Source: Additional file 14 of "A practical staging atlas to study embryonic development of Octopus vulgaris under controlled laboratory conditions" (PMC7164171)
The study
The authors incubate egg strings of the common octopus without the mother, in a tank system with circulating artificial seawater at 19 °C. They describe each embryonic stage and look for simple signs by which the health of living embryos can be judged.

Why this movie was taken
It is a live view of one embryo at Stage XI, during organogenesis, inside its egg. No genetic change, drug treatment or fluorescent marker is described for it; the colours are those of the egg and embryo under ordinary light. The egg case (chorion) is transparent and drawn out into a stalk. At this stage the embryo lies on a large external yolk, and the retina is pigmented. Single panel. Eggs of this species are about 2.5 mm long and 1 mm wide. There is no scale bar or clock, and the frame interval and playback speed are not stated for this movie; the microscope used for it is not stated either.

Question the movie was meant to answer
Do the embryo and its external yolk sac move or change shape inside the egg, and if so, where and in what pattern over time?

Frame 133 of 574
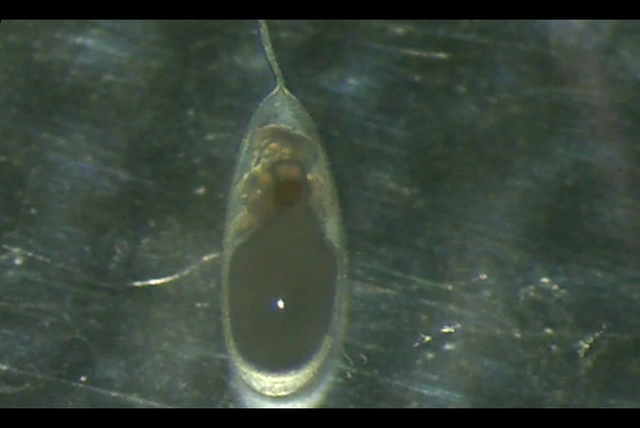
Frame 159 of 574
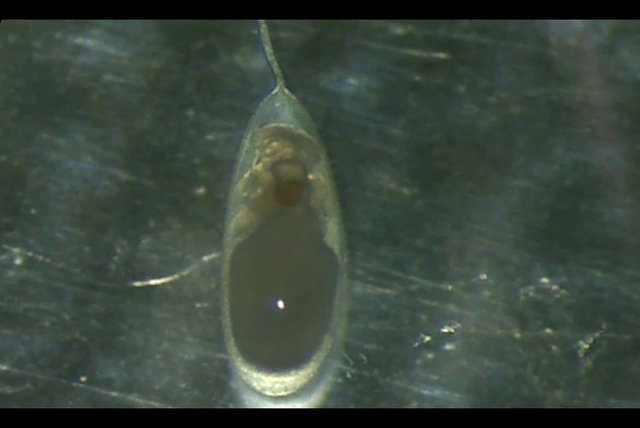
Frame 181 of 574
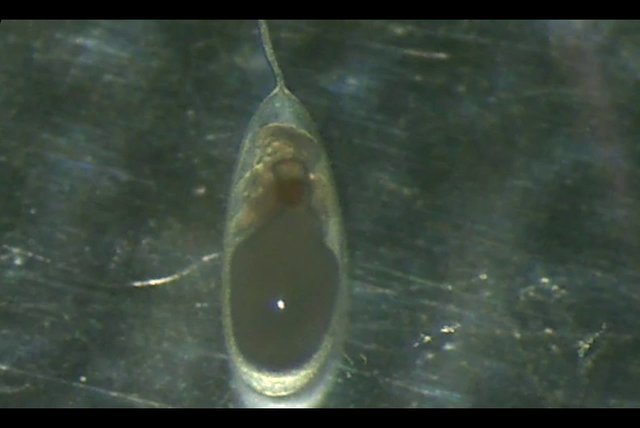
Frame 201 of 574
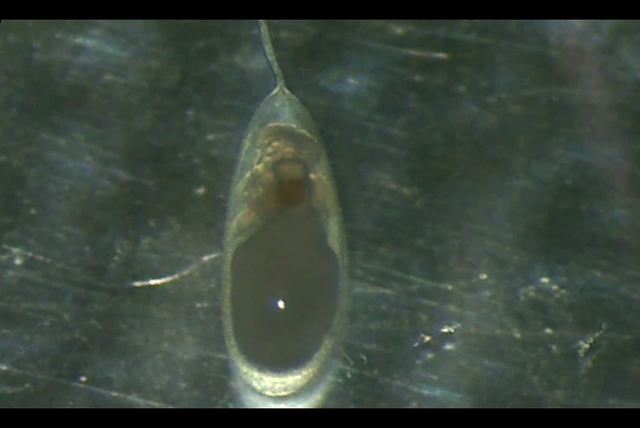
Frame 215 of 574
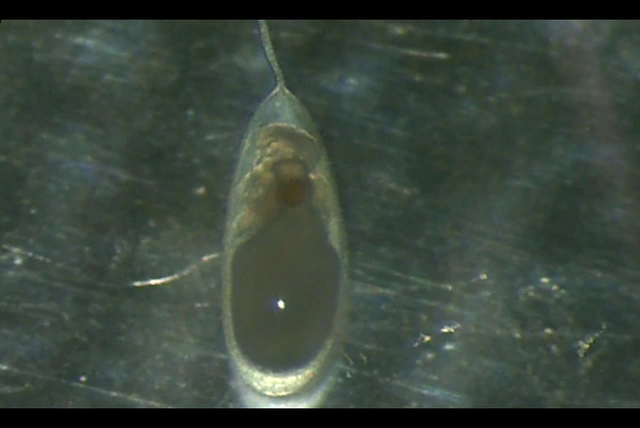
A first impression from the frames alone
One-sided wave circles the visible edge of the yolk sac instead of passing down it as a ring. Seen: the notch forms at about 130, the bulge runs down one flank (about 155-230), the far end advances (about 240-300), and the bulge then climbs the other flank toward the head (about 275-370). The two flanks are out of phase, and the second carries the bulge in the opposite axial direction. Known: contractions of the cephalopod yolk envelope occur before the hearts take over. Inference: a symmetric peristaltic ring would change both flanks together and travel one way. This path suggests activity spreading from one point over a closed sheet, or a tilted or helical front. Some whole-sac lean is also present and may contribute.

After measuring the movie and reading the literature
Octopus yolk squeeze runs side to side
In two recordings of early octopus embryos, each squeeze of the yolk bag is not a ring sliding along it but a wave that starts on one side of the body, crosses the far end and climbs the other side; in the second recording 30 of 30 waves clear of end-on views kept this body-fixed route.

Before an octopus embryo's hearts beat, the muscular envelope of its yolk sac contracts in waves thought to move blood. The source paper calls them peristaltic and cites this movie, but the passages I read give no route, and the figures I opened (1, 4-7) show only anatomy. The first reader proposed that the wave circles the visible edge instead of passing down it as a ring.

What could not be tested: no marker shows muscle activity, no two views are simultaneous, and the later-stage control failed. Cause and starting point therefore remain inferred.

The route itself is seen. In the main movie, one full wave of one, a bulge runs down the right flank (frame 213 near the arms, 261 lower down), across the far end (300) and up the left flank (343 to 394), at near-constant speed (r = -0.99). It reaches 2.5-6.8 px against about 0.3 px noise, over a steady background.

The main rival is a lean of the whole embryo. Lean is present: the eye sways 3 px and a shifting outline reproduces 85% of the edge-displacement variance. But at frame 321 the upper left flank is drawn in about 3 px, the lower left is pushed out 1.5-4 px, and the right is near rest. A rigid body cannot do that. A local wave travels, with sway alongside it.

Additional file 1 supplies other viewing angles, because the Stage XI embryo turns slowly in its egg. I scored 38 waves. All 16 in file frames 1-400 climb the right flank. All 14 in frames 491-830 run the opposite way. Between, with both eyes at the sides, four waves are mixed and right-flank movement nearly vanishes. In the last four, lower steps agree but the uppermost step is split two to two. Direction thus follows the body, not camera, light or egg case, and a symmetric ring is excluded for these recordings.

Two results fit less neatly. Waves in the first 100 frames keep a lag although both eyes are visible, and most right-flank motion (81-89%) is in phase.

In both recordings the wave ends on the flank with the larger swellings. Compared with the labelled lateral view in Fig. 5, that is probably the posterior, funnel side. A point origin and a strongly tilted ring cannot be told apart.

The claim covers two recordings, at most two embryos, at one stage. The contractions are known; ten searches found no description of their route, but older monographs I could not read may contain it. I rate this a real refinement of known behaviour.

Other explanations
1. Symmetric ring only looking one-sided: predicts flanks in phase and motion toward the far end in every view. Against: 16 of 16 waves climb the right flank before the turn and 14 of 14 descend after. 0.03.

2. Rigid lean or orbit of the whole embryo: a shift vector turning right, down, left would also send a band round the edge and would reduce flank movement in front/back views. For: 85% of variance, eye sway, 81-89% shared time course on the right flank. Against: opposite displacements on one flank while the other is still, frames 181 and 321; a phase gradient within the right flank alone, 16 of 16 positive and 14 of 14 negative. A real companion motion; sole cause 0.05.

3. Slow rotation of an asymmetric embryo: rotation takes hundreds of file frames, waves recur every 24. Below 0.02.

4. Camera, water, egg-case motion or one-sided light: stable background in the main movie, reversal under the same lighting. Movie 1 does drift by several px and was registered on the egg-case tip first. Below 0.02.

5. Strongly tilted or helical ring: inseparable here from a point-origin wave; about 0.45 as the geometry of the best explanation.

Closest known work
Nearest, opened: PMC7164171 (source). Same: the waves, called peristaltic. Left as new: one-sided, body-fixed route and its reversal as the embryo turns. Others opened by keyword passages only: PMC8384421 (octopus brain), PMC9641376 (late squid embryos, mantle contractions), PMC5496417 (octopus digestive anatomy); no yolk-envelope waves in the returned passages. Ten searches returned no paper on wave route. Untested leads: the source's references 12 and 33, Naef 1928 and Boletzky, which may describe the direction.

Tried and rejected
Stage XVII negative control: missing edges and noise of several px. Upper left edge of movie 1: contrast too low, phases are noise. Phase-colour maps depend on contrast sign. Windowed cross-correlation gave conflicting values near the turn: file 301-380 +6.0 (corr 0.57), 351-430 -5.9 (0.57) from lower left but +1.4 from lower right, 401-480 0.0 (0.35); replaced by per-wave phases. Left-flank 'fastest outward' times by row too noisy. Automatic eye finding failed in several windows, so orientation was read by eye. One script failed with a syntax error. Peak finding gave 38, 38 and 36 waves at three places. No period in seconds: frame rates are unstated.

